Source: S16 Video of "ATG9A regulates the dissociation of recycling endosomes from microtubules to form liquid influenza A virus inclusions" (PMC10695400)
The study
The authors infect human lung epithelial A549 cells with influenza A virus (PR8) and study viral inclusions, cytosolic condensates in which viral ribonucleoproteins (vRNPs) gather with Rab11a recycling endosomes. They test what the host protein ATG9A, a lipid scramblase known from autophagy, does in this.

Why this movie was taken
It is the ATG9A-depleted condition, paired with a non-targeting siRNA control movie. A549 cells were treated with siRNA against ATG9A for 48 h, then infected (MOI 10) with PR8 virus expressing PA-mNeonGreen (magenta; PA is a vRNP subunit, so it marks vRNPs and viral inclusions). SiR-tubulin (green) labels microtubules. DMSO, the vehicle for nocodazole, was added for 2 h at 8 h postinfection; the caption puts imaging at 10 h, the figure legend at 8 h. Spinning disk confocal, single panel; the white box marks a region of interest. The clock runs 00:00 to 01:59 over 120 frames, about 1 s apart if it reads min:s, though the caption says 2 s/frame. Scale bar 10 µm.

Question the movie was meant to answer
When ATG9A is depleted, what shape do the PA-labelled structures have, how do they move, and how are they placed relative to microtubules?

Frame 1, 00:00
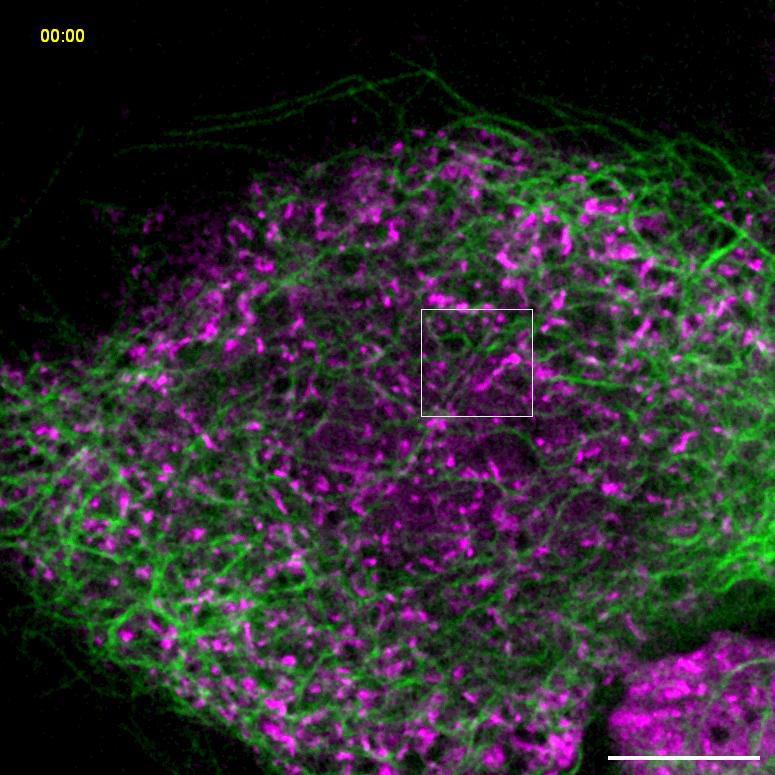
Influenza vRNPs, assembled in the nucleus and exported, are gathering in the cytosol of this ATG9A-depleted cell. From other work, vRNPs bind Rab11a on recycling endosomes through the polymerase and collect with these membranes into liquid-like inclusions, often rounded, near ER exit sites. These are thought to concentrate the eight genome segments for assembly. Microtubule motors can carry, deform or bring together the associated membranes, so the inclusions' shape probably reflects a balance between condensate cohesion and pulling by the transport machinery. ATG9A moves lipids between membrane leaflets and traffics on vesicles; removing it tests whether it influences that balance.

Infection is well advanced: PA has accumulated in many inclusions throughout the cytoplasm, over a diffuse pool. Many are small puncta, but others are rods or bent, beaded ribbons; the one in the boxed region is roughly 3–4 µm long, unlike a relaxed droplet. The microtubule network is intact, as expected with DMSO, and dense toward the periphery. Several elongated inclusions run parallel to or touch microtubules, suggesting attachment, although in so dense a mesh some overlap is chance. A single frame cannot show movement, and attributing these shapes to ATG9A loss needs the control movie.

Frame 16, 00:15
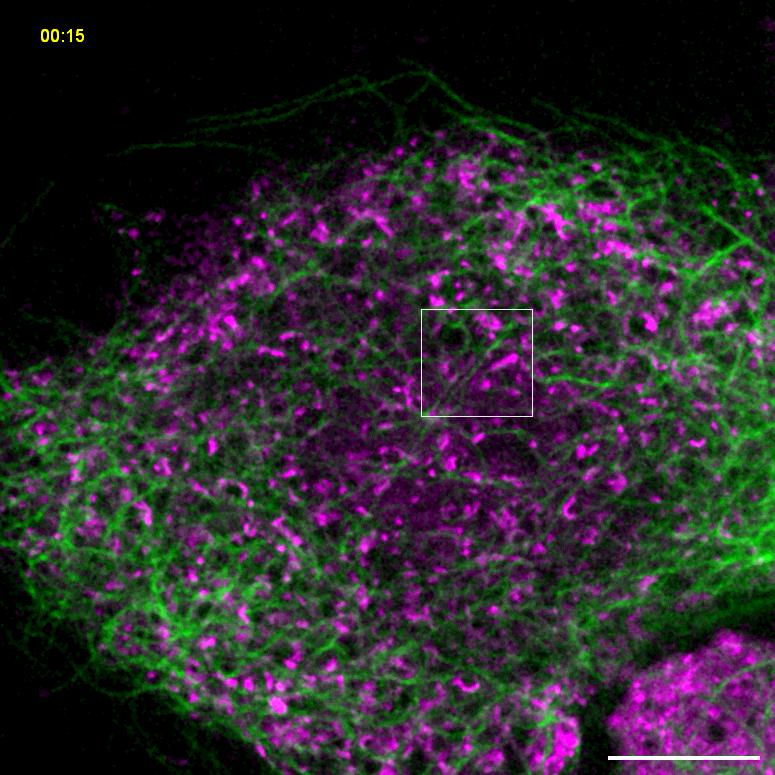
PA-marked inclusions are being split, reshaped and hauled within seconds, while the larger microtubule bundles largely keep their layout, so bulk cell movement cannot explain the changes. In the boxed region, the long ribbon comes apart by about 00:03. Its lower part stays in focus beside the upper one, curls into a loop by 00:05 and breaks into puncta by about 00:08, so this looks like real fission. The upper part rounds into a compact body that stays nearly in place, then lengthens again into a rod about 2 µm long by 00:15. Rounding and re-extension suggest a deformable structure, probably relaxing under condensate or membrane tension when pulling eases and stretching when motors engage.

Below the box, a PA-marked rod about 2 µm long runs along a microtubule from about 00:01 to 00:08. It covers roughly 12 µm toward the denser microtubule side, at about 1–2 µm/s depending on the true frame interval, which is in the motor range. It passes a stationary elongated inclusion on the same track, where some PA could have been exchanged, since the two cannot be told apart at 00:04. One inclusion is thus carried far while its neighbours stay put. In other work on lung epithelial cells, Rab11a moves mainly along microtubules (PMC6946661).

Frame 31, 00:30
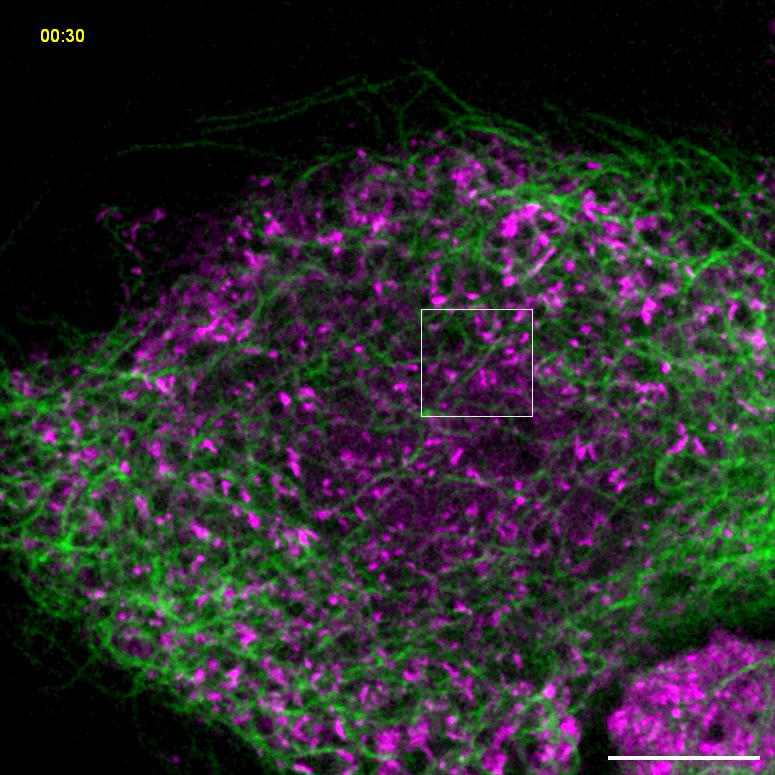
PA-marked inclusions keep cycling between drawn-out and compact shapes in this ATG9A-depleted cell. In the boxed region, the rod gains a thin tail by about 00:20. The tail and the brighter head then part and touch again between 00:21 and 00:23, both in focus, and the head shrinks to a zigzag and then to short pieces and puncta by 00:30. The neighbouring microtubule is still recognisable throughout, so the rod did not disappear because its track was lost. Repeated fission of a stretched inclusion is the likeliest reading, though some PA may have left the focal plane.

Above and to the right of the box, a large bent PA ribbon gives way at 00:28 to a slender, straight rod about 2.5 µm long, which was probably freed from its end. The rod barely moves until 00:29, then steps about 1.8 µm along its own axis by 00:30. That is roughly 1–2 µm/s depending on the true frame interval, in the range of motor-driven transport and too directed for simple diffusion. Below and to the right of the box, two short rods stay in a V beside microtubules from about 00:28, with a gap between them, so not all elongated inclusions are travelling; some may be tethered or paused.

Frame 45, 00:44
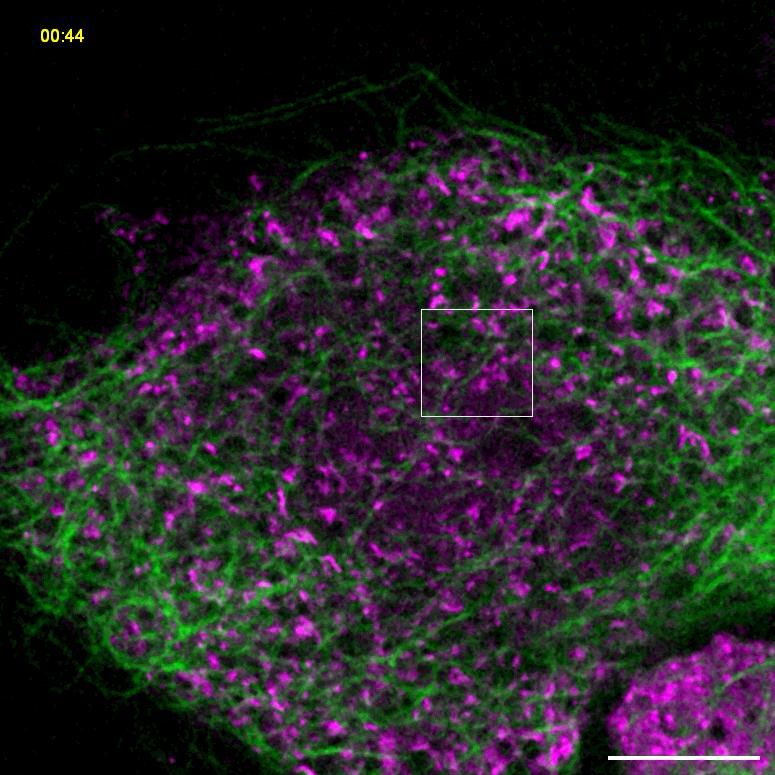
The slender rod that had started to travel is halted and bent, still in one piece. Followed from second to second, it moves on until about 00:31, stretches to roughly 3.5 µm toward the box at 00:32, then recoils by 00:33 to a bent rod of about 2 µm. It holds that site to about 00:41 before shifting some 1 µm and tightening into a hook by 00:43. Extension followed by recoil without rupture suggests an elastic, membrane-linked structure, probably held at its rear while its front is pulled.

Other inclusions deform without travelling. Below and left of the box, an irregular inclusion where microtubules cross stays in place from 00:30 to 00:44 while its outline shifts between lumpy, ribbon-like and wedge-shaped. Close to it, a curved rod at 00:39 turns and shifts about 1.5 µm to become the bent rod seen from 00:41, so an inclusion can reorient quickly without a long run. The two arms of the V noted earlier lengthen and meet at their tips by about 00:41, giving the hairpin seen at 00:44; this is contact between two inclusions rather than one folded inclusion. In the box, mostly small pieces remain along the persisting microtubule, with no long ribbon re-formed.

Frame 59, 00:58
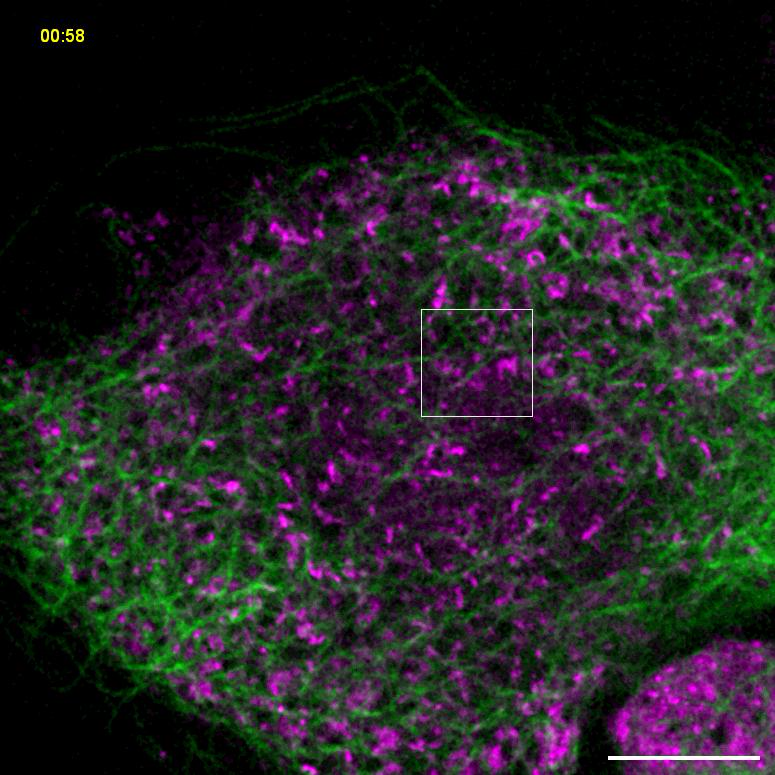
PA-marked inclusions keep bending, stretching and recoiling around fixed points in this ATG9A-depleted cell. Above and to the right of the box, the rod that halted earlier stays at one site as a hook until 00:49, opens by 00:50, is straight and about 3 µm long at 00:53, then recoils to a hook by 00:54 and curls into a ring about 1.2 µm across by 00:58. It can be followed from one second to the next, so this is one object. A flexible tubule-like membrane carrying vRNPs, pulled by motors and curling when released, would explain the sequence better than a simple liquid droplet, which should round up without a hollow centre.

The hairpin below and right of the box comes apart at 00:50, and its two arms are again separate rods in that area at 00:58. Two inclusions therefore stayed in contact for about nine seconds without lasting fusion. In the box, PA forms a loop and a curved rod and then a compact, irregular body near the upper end of the persisting microtubule, possibly as neighbouring pieces coalesce.

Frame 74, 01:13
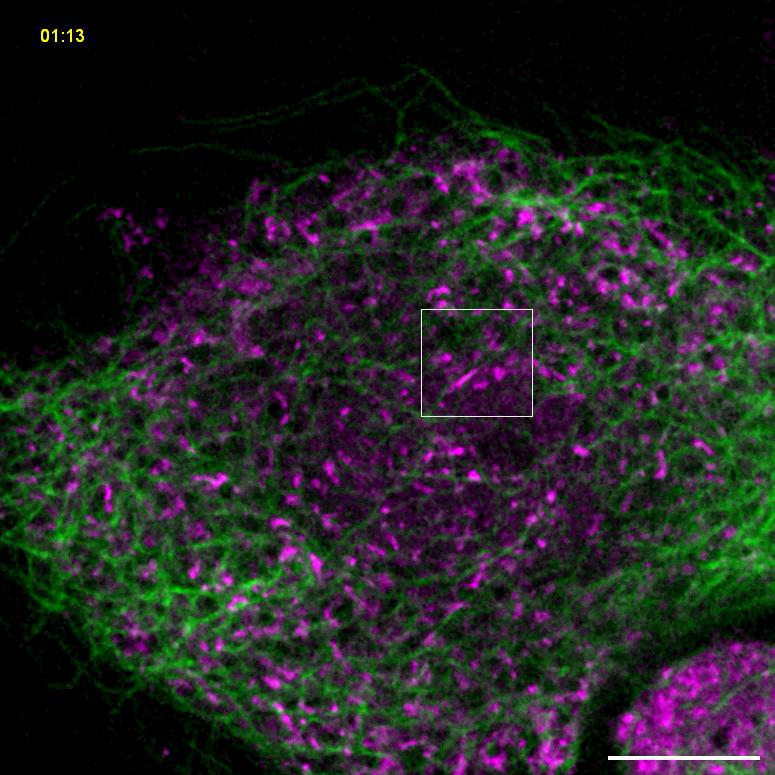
The curled inclusion above and right of the box has reopened and become the cargo that now runs along the boxed microtubule. The ring holds until 01:01, opens into an L at 01:02 and straightens into a rod nearly 3 µm long by 01:04. It swings down into the box, reaching the upper end of the microtubule by 01:06. The compact body that lay nearby stays where it was, so it is not the source. The rod pauses there until about 01:09, then runs roughly 3.4 µm down the same microtubule between 01:10 and 01:13, at about 0.5–1 µm/s depending on the true frame interval, as expected for motor-pulled, membrane-associated cargo. One inclusion thus passes from halted and curled to extended and travelling; the ring was a reversible resting shape, perhaps a tubule released from its motors and then re-engaged.

Other inclusions deform without such a run. Well to the left and below the box, a short body stretches in place into a ribbon of about 2 µm by 01:06, then shortens and appears branched. Just below the box, a rod creeps about 2 µm along a microtubule, mostly before 01:06, then nearly stops and becomes compact. Stretching therefore occurs both with and without travel, probably depending on whether the membrane is free or anchored.

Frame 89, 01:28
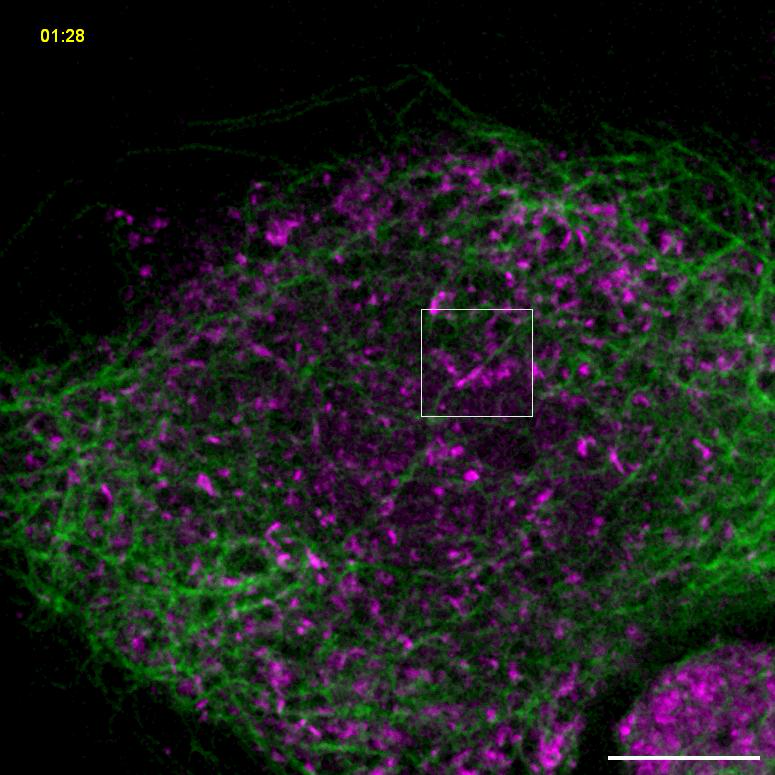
The boxed PA-marked inclusion has stopped travelling but is still being reshaped along its microtubule. After its run, the rod's lower end stays within about 0.2 µm of one place from 01:14 to 01:28, while the rest varies mostly between 1.5 and 2.7 µm in length. Around 01:18–01:20 it looks wavy and touches neighbouring PA-marked pieces, giving a longer combined outline, and it is a separate straight rod again by about 01:24. Its axis stays roughly in line with the microtubule, now visible beyond the rod's upper end. One end is probably held while motors or membrane tension change the rest, so travel and anchoring are successive states of the same inclusion.

Below and right of the box, an upright rod holds its site until 01:19. It then folds over within a second and shifts almost 3 µm sideways. By 01:23 its leading end touches a small upright PA-marked inclusion that was already there, and the pair forms an L and then a U before a straight rod with a side branch remains at 01:28. Part of this bending is thus contact between two inclusions, perhaps partial fusion. A larger compact inclusion close by stays separate, so proximity alone does not ensure rapid fusion here.

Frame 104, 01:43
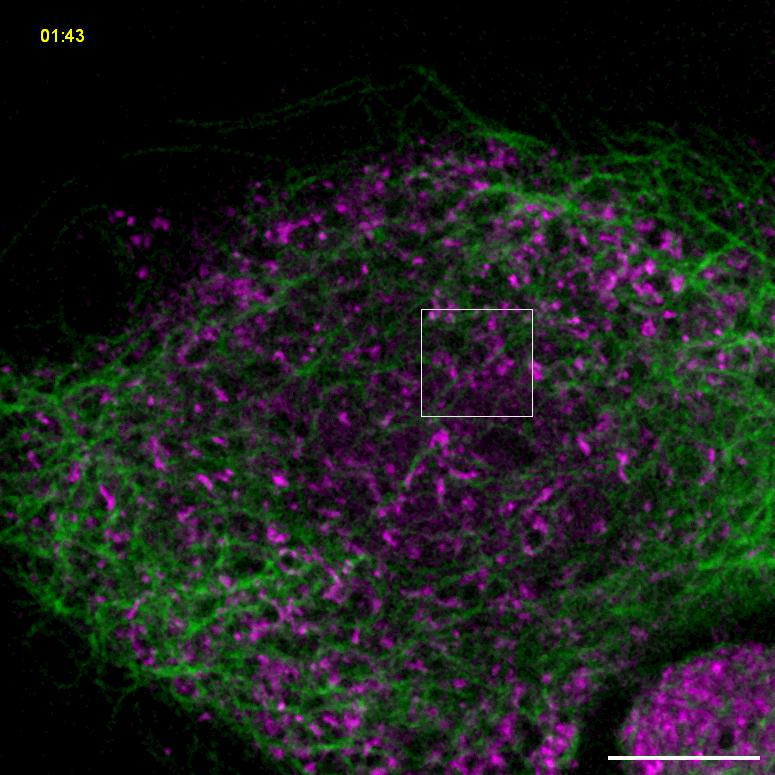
The boxed PA-marked inclusion has resumed travel along its microtubule, so its anchoring was reversible. The rod lengthens toward 3 µm at 01:30–01:31, bends down the track by 01:32, reaches the box's lower edge at 01:33 and lies below the box at 01:34. It has then moved about 4.5 µm, at 0.5–1 µm/s on average depending on the true frame interval, again in the motor range.

At 01:35–01:36 it is drawn out thinly along the microtubule below the box and reaches PA already lying farther down, making a bent ribbon about 5 µm long. The ribbon parts quickly. A gap separates it from a compact PA cluster that was already at its upper end by 01:36, its foot is detached by 01:37, and the rest breaks into pieces by about 01:40. These gaps open while the microtubule beneath stays in focus, so severing by uneven pulling is more likely than focal drift. By 01:43 a fragment about 1 µm long remains on the microtubule, with nearly PA-free track between it and the upper cluster.

Farther right, the rod and its compact neighbour still appear separate at 01:43, again showing that close inclusions need not fuse quickly.

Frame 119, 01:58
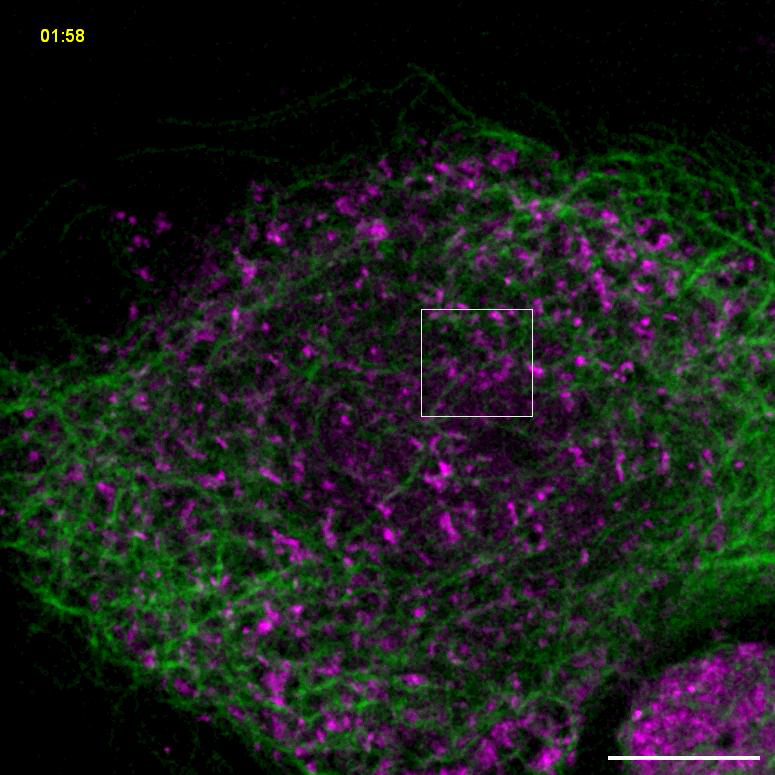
The last PA-marked fragment on the microtubule below the box has left its track and joined a neighbouring cluster, so the ribbon's PA is being redistributed. At 01:44–01:45 the fragment bends off as an arch where a second microtubule crosses, probably switching tracks, and by 01:49 its end meets the short streaks beside it. Together they form a bright, irregular body by about 01:50 that still holds at 01:58, by gathering or partial fusion. The microtubule it left remains in focus, with roughly 3 µm of nearly PA-free length from 01:50 and PA still at its lower end.

Farther left and below, a PA-containing ring about 1.5 µm across opens after 01:46 into a branched ribbon that changes outline but stays local, as a flexible membrane held at several points might.

To the end, inclusions in this ATG9A-depleted cell are often elongated and repeatedly remodelled, some along microtubules, others apparently anchored. Whether ATG9A loss increases this microtubule-linked stretching depends on the control; compact inclusions also persist here.

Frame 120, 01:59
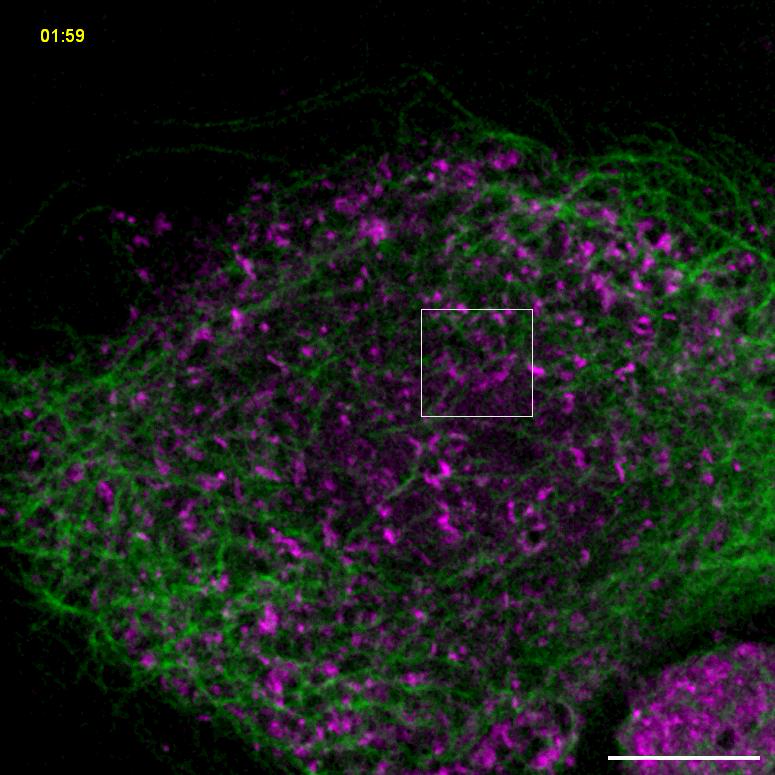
PA-marked inclusions mostly hold their positions over this single frame step, while their outlines still shift in this ATG9A-depleted cell. The bright irregular body beside the microtubule below the box stays put and that microtubule persists, so the gathering there has now lasted about ten seconds. To its right, an upright rod also remains. These inclusions are probably held by attachments to the track or to surrounding membranes.

Nearby, PA again outlines most of a persistent dark space about 1 µm wide, making a ring under 2 µm across. The ring looked nearly complete a few seconds earlier and then patchy, so its closing now is a fluctuation rather than new wrapping. vRNP-bearing membranes may lie against an organelle or vacuole there, though the space has no marker. In the boxed region, clustered pieces look more like a continuous streak about 3 µm long. One frame cannot separate real joining from small movements in depth, so neither change shows fusion.

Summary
In influenza-infected cells, exported vRNPs gather with Rab11a membranes into inclusions, which other work describes as liquid-like and often rounded. Their shape probably reflects cohesion and membrane tension working against pulling by microtubule motors. In this ATG9A-depleted cell the microtubules are intact, and PA marks many puncta, rods and bent ribbons from 00:00.

The boxed ribbon of about 3 µm splits in focus by 00:03; its upper part rounds up, becomes a rod again by 00:15 and is in pieces by 00:30. Below the box, a rod runs about 12 µm along a microtubule before 00:08. A second rod, appearing at 00:28, can be followed for over a minute: it runs, halts as a hook by 00:33, curls into a ring by 00:58, reopens at 01:02, runs along the boxed microtubule at 01:10–01:13, stays with one end held until 01:30, then moves on and is drawn into a ribbon of about 5 µm at 01:36. That ribbon breaks up, and a fragment joins a neighbouring cluster by 01:50, leaving its track nearly bare. Elongation is thus frequent, and travel alternates with anchoring. Both labels fade during the movie, so dimmer PA late on need not mean loss of vRNPs.

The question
With ATG9A depleted, most PA-labelled structures are still small, but many are rods, hooks or ribbons, the larger ones about 2–3 µm long and briefly up to 5 µm. They move in short directed runs at roughly 0.5–2 µm/s depending on the true frame interval (00:01–00:08, 00:29–00:32, 01:10–01:13, 01:31–01:34), or bend and stretch in place (00:33–01:01, 01:13–01:28). Several lie on or parallel to microtubules, most clearly at 01:13 in the box and at 01:35–01:43 below it. Elsewhere the mesh is too dense to exclude chance overlap.

In the paired control cell the inclusions are mostly compact: about 14% are more than twice as long as wide, against about 32% here, and their pattern changes more slowly. This agrees with ATG9A loss favouring elongated, mobile inclusions, but it is one cell each, and this cell has far more PA signal and a different imaging plane. In the ATG9A-depleted cell given nocodazole, PA sits mainly in large clumps near the cell edge, consistent with a need for microtubules; other work also finds that nocodazole largely stops inclusion movement and makes inclusions larger and rounder (PMC10154025).

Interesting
1. One inclusion curls into a hollow ring (00:58–01:01) and then reopens into a travelling rod. This fits a vRNP-coated tubule better than a plain droplet. I am confident of the sequence, but not of the membrane; test with Rab11a or membrane labelling at super-resolution, and acute motor inhibition.

2. PA outlines a ring just under 2 µm across around a dark space that persists from about 01:32 to 01:59, alternately patchy and nearly complete. vRNP-bearing membranes may contact a vacuole, endosome or lipid droplet. I am confident of the ring, but not of the organelle; test with Rab11a, LAMP1 and lipid-droplet markers, or correlative electron microscopy.

3. The neighbouring cell at lower right has dense PA in a smooth-edged region with dark patches. It resembles a nucleus retaining PA, but its PA pattern rearranges within seconds and microtubules cross it, whereas PA in the control cell's nucleus keeps a nearly fixed pattern. It is more likely crowded cytoplasm of a rounded or thicker cell. Confidence is moderate; test with a DNA stain and volume imaging.

